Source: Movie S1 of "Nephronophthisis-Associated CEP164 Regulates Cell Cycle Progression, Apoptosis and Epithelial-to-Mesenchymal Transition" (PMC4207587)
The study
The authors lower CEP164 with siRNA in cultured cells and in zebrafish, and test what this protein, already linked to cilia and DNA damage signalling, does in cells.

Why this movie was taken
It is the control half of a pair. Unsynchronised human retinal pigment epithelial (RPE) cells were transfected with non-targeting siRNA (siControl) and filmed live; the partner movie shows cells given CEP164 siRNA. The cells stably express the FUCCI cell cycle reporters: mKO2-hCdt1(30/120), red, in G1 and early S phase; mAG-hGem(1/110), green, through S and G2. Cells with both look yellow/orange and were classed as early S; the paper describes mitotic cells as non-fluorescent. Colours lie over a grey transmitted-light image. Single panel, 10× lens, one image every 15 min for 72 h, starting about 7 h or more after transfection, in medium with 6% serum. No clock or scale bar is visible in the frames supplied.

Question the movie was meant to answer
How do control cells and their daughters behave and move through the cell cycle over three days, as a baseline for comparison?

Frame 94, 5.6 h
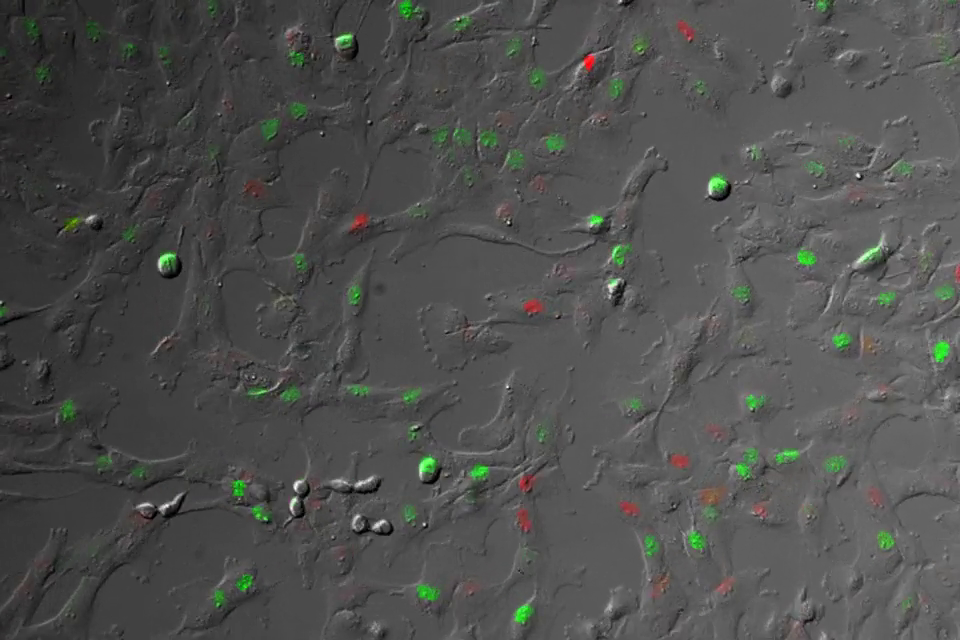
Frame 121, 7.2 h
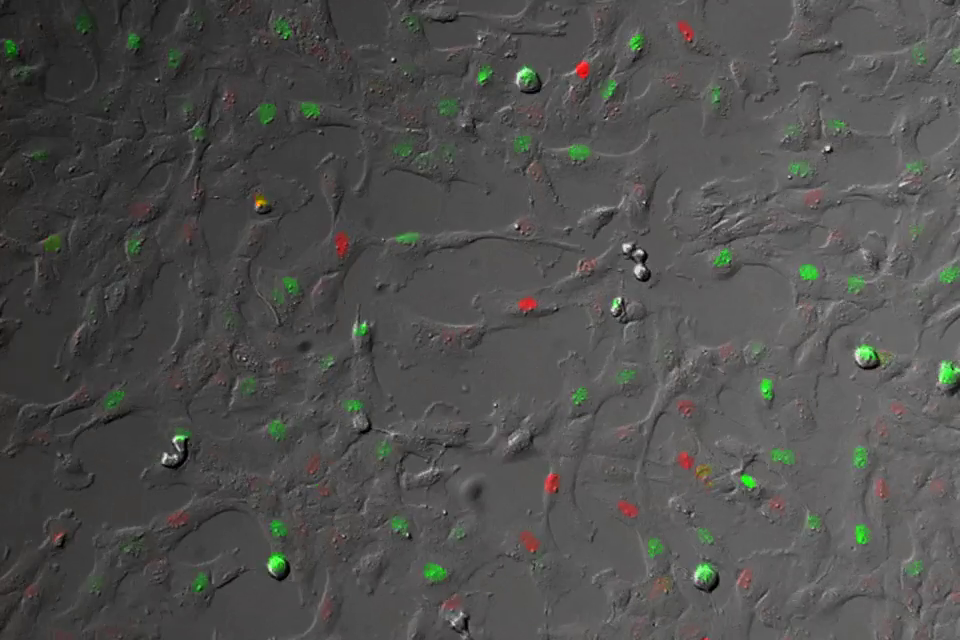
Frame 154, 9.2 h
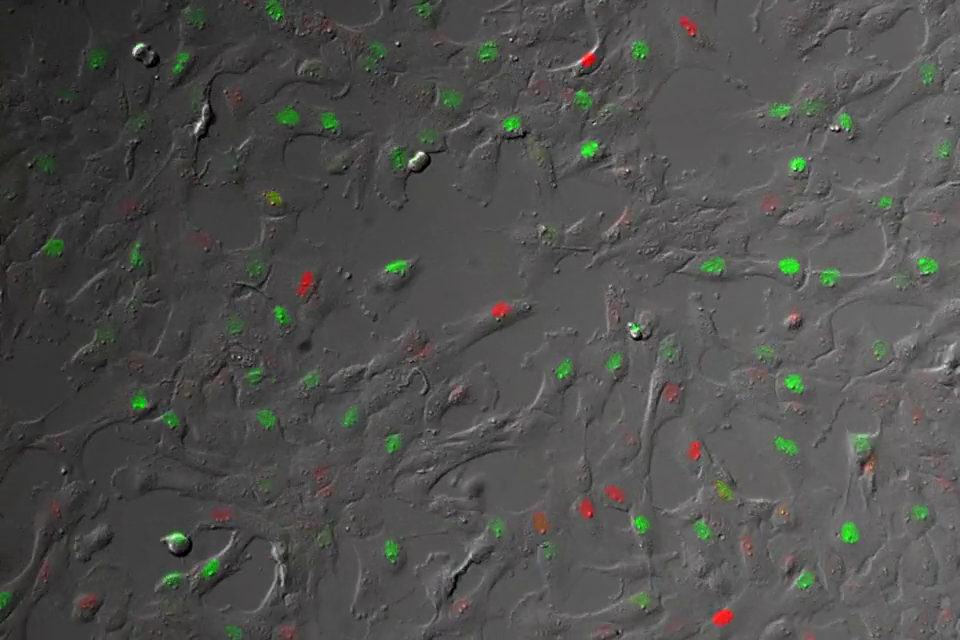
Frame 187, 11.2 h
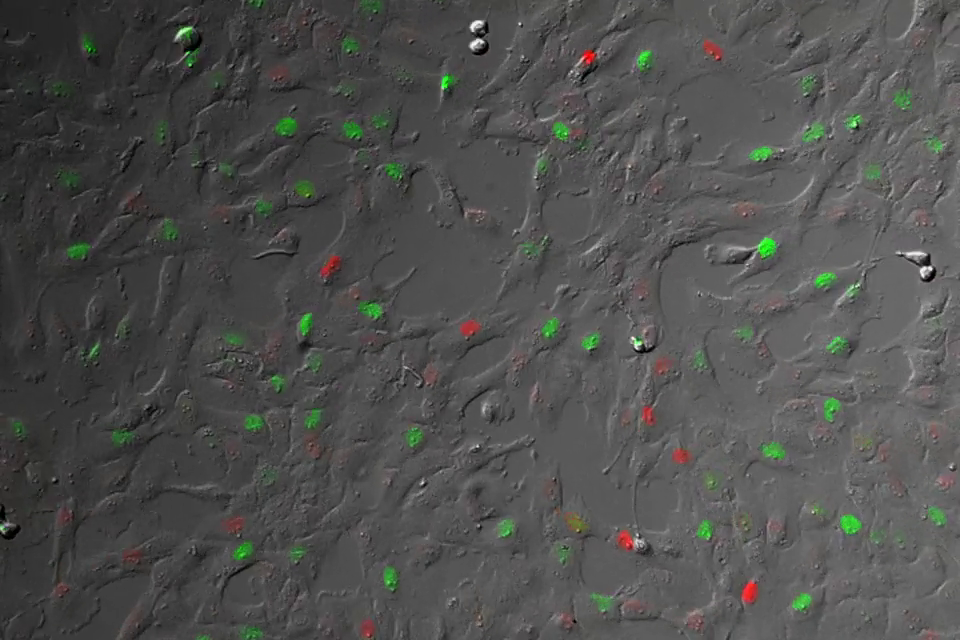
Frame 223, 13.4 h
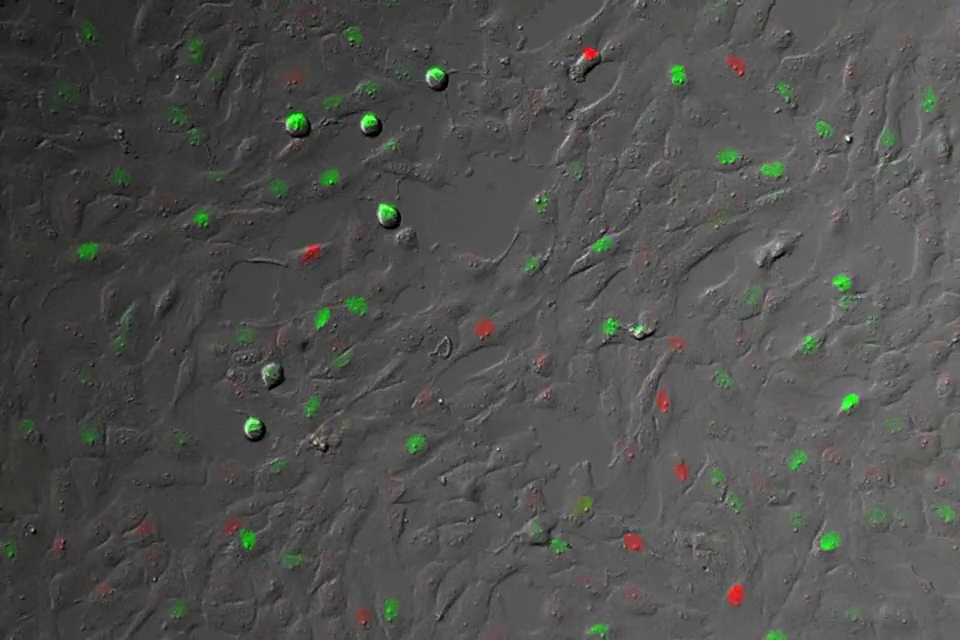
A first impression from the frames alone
A small set of Cdt1-bright cells stays Cdt1-positive for about 59-66 h among cycling neighbours. Seen: the notes single out one central cell, but the contact sheets suggest a small class. Two bright Cdt1-positive nuclei near the top and the central one can be followed from about 5.6 h to 72 h, and one lower right of centre from about 13 h. None shows a visible geminin phase or rounding at division, while neighbours divide. A fifth, at lower left, holds from about 25 h. They are Cdt1-bright before the layer is confluent, so crowding alone cannot have started this state. Inference: a control subpopulation in durable G1 exit (p21-high quiescence, early senescence, or stress from transfection or reporter expression). It would inflate any G1 or arrested fraction scored after CEP164 siRNA unless subtracted.

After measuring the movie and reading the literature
Five control cells stay undivided for 72 hours
In one control movie, five of the six brightest red cells whose fate could be followed kept the "not yet copying DNA" marker for all three days without dividing while neighbours divided, which fits the resting state already known in this cell type, although its cause was not tested.

RPE cells in this control movie divide and fill the field, but a few take no part. What could not be tested comes first: there is no p21, Ki-67, phospho-Rb or senescence marker, no second control movie, and the knockdown movie could not be followed for 72 h. State and cause are therefore inferred.

The file reduces to 289 real images (72 h at 15 min), and all were used. Eight nuclei were bright at 8 h. Five stay red from 0 to 72 h with no green phase (green/red at most 0.11 on the final tracks) and no visible division; one enters S phase; two have unknown fate. The observation is thus stronger than first stated: the full 72 h, and the lower-left cell is red from about 5.5 h, not 25 h.

The same method sees the opposite outcome. Cell D, as bright as the others, turned yellow at about 31-33 h and then green. Dimmer cells stayed red for about 46-48 h and then entered S phase. So long red phases are partly reversible, and the five may be one end of a range. Still, of nine nuclei above 90 grey levels at 24 h, eight stayed red to the end, against a median of about 23. One of those eight had a conflicting track, which images showed to be a tracker jump.

The five were red at 0 h, bright by 8 h before the layer closed, and then level, which argues against crowding as the start. The best reading is G0-like exit: quiescent FUCCI cells are several times brighter in mKO2-hCdt1 than cycling G1 cells, and 21-22% of G1 hTERT-RPE1 cells arrest spontaneously. Seeding without serum before transfection is an equally open cause.

The claimed consequence is doubtful. The paper reports phase durations from followed cells, control G1 20.0 h and knockdown 10.7 h. Cells that never finish G1 would be left out or would lengthen control G1; they would not mimic a knockdown arrest. In the passages and figures read, such cells are not mentioned.

Verdict: the observation is real in this one movie; the explanation is plausible and unproven; it is a further case of a known RPE arrest. What is left as new is only its 72 h duration in five cells.

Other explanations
1. Identity swap or missed division in the five: about 2%. Against: checks. For: G has 8 ambiguous images.
2. Stuck or dead red debris: about 2%. Against: cells spread, move up to about 100 px and keep nuclear shape.
3. Cells that cycle with a faulty geminin reporter: about 3%. Against: no rounding or splitting.
4. High-copy reporter cells, so brightness is not a G0 mark: about 20% as a contributor; needs a second marker. It would not explain the lack of division.
5. Senescence for some cells: 15-20%; untested. D's re-entry argues against it for the whole bright class only.
6. Crowding alone: about 5% for the five (bright at 8 h). It may explain dimmer red nuclei that accumulate later, about 44 per frame at 8 h and 236 at 70 h; not tested.
7. Far end of an ordinary G1 spread rather than a separate class: about 20-25%. For: dimmer cells red about 46-48 h then S, and D. Against: skewed brightness at 24 h (nine above 90, two between 60 and 80, the rest 55 or less).
8. Transfection or imaging stress as the cause: possible, untested; the cells were red before imaging light began.

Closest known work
Nearest: PMC5364389 (opened). Same line (hTERT-RPE1), live tracking, a minority arresting in G1 in serum without added damage (47/219 and 50/222; G1 over 600 min), p21/p53 dependent; arrest after serum removal is p21-independent. Differs: p21/PCNA/CDK2 reporters, 10 h cutoff; the passages read do not state multi-day persistence.
PMC9511499 (opened): RPE cells; spontaneous p21-high arrest in unperturbed cells and a separate serum-starvation arrest. It reports CDT1 falling along the starvation trajectory, which counts mildly against starvation as the cause of bright red, though the FUCCI fragment is regulated differently.
PMC3774768 (opened): NMuMG/FUCCI and mouse immune cells; G0 cells are mKO2-bright and Ki-67 negative and re-enter after wounding in 12-20 h. Differs: confluence or immune G0.
PMC8703172 (abstract only): spontaneous G0 of varying duration in prostate cancer cells.
Left as new: only the 72 h duration in five cells, and their presence in this paper's control.

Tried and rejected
Measurements that went against the reading: D re-entered at about 32 h; dimmer cells re-entered after about 46-48 h red; S2 gave no 72 h cell; the wide tracker's path for one extra bright cell ended at 60.5 h with green/red 7.2. An every-image strip for 50-72 h shows this last was a tracker jump: the nucleus stays red beside a passing green cell.
The narrow tracker split B and G, and the seed tracker began E only at 3.25 h; wide linking and images resolved these.
F jumped between cells and was discarded. H and a bottom-edge cell have unknown fate. Wide-radius tracks of dim nuclei swap late in the crowd and were not used for persistence.
The S2 comparison was abandoned: it starts with round, mostly red cells and stays sparse; S1 starts spread with many green cells and becomes confluent.

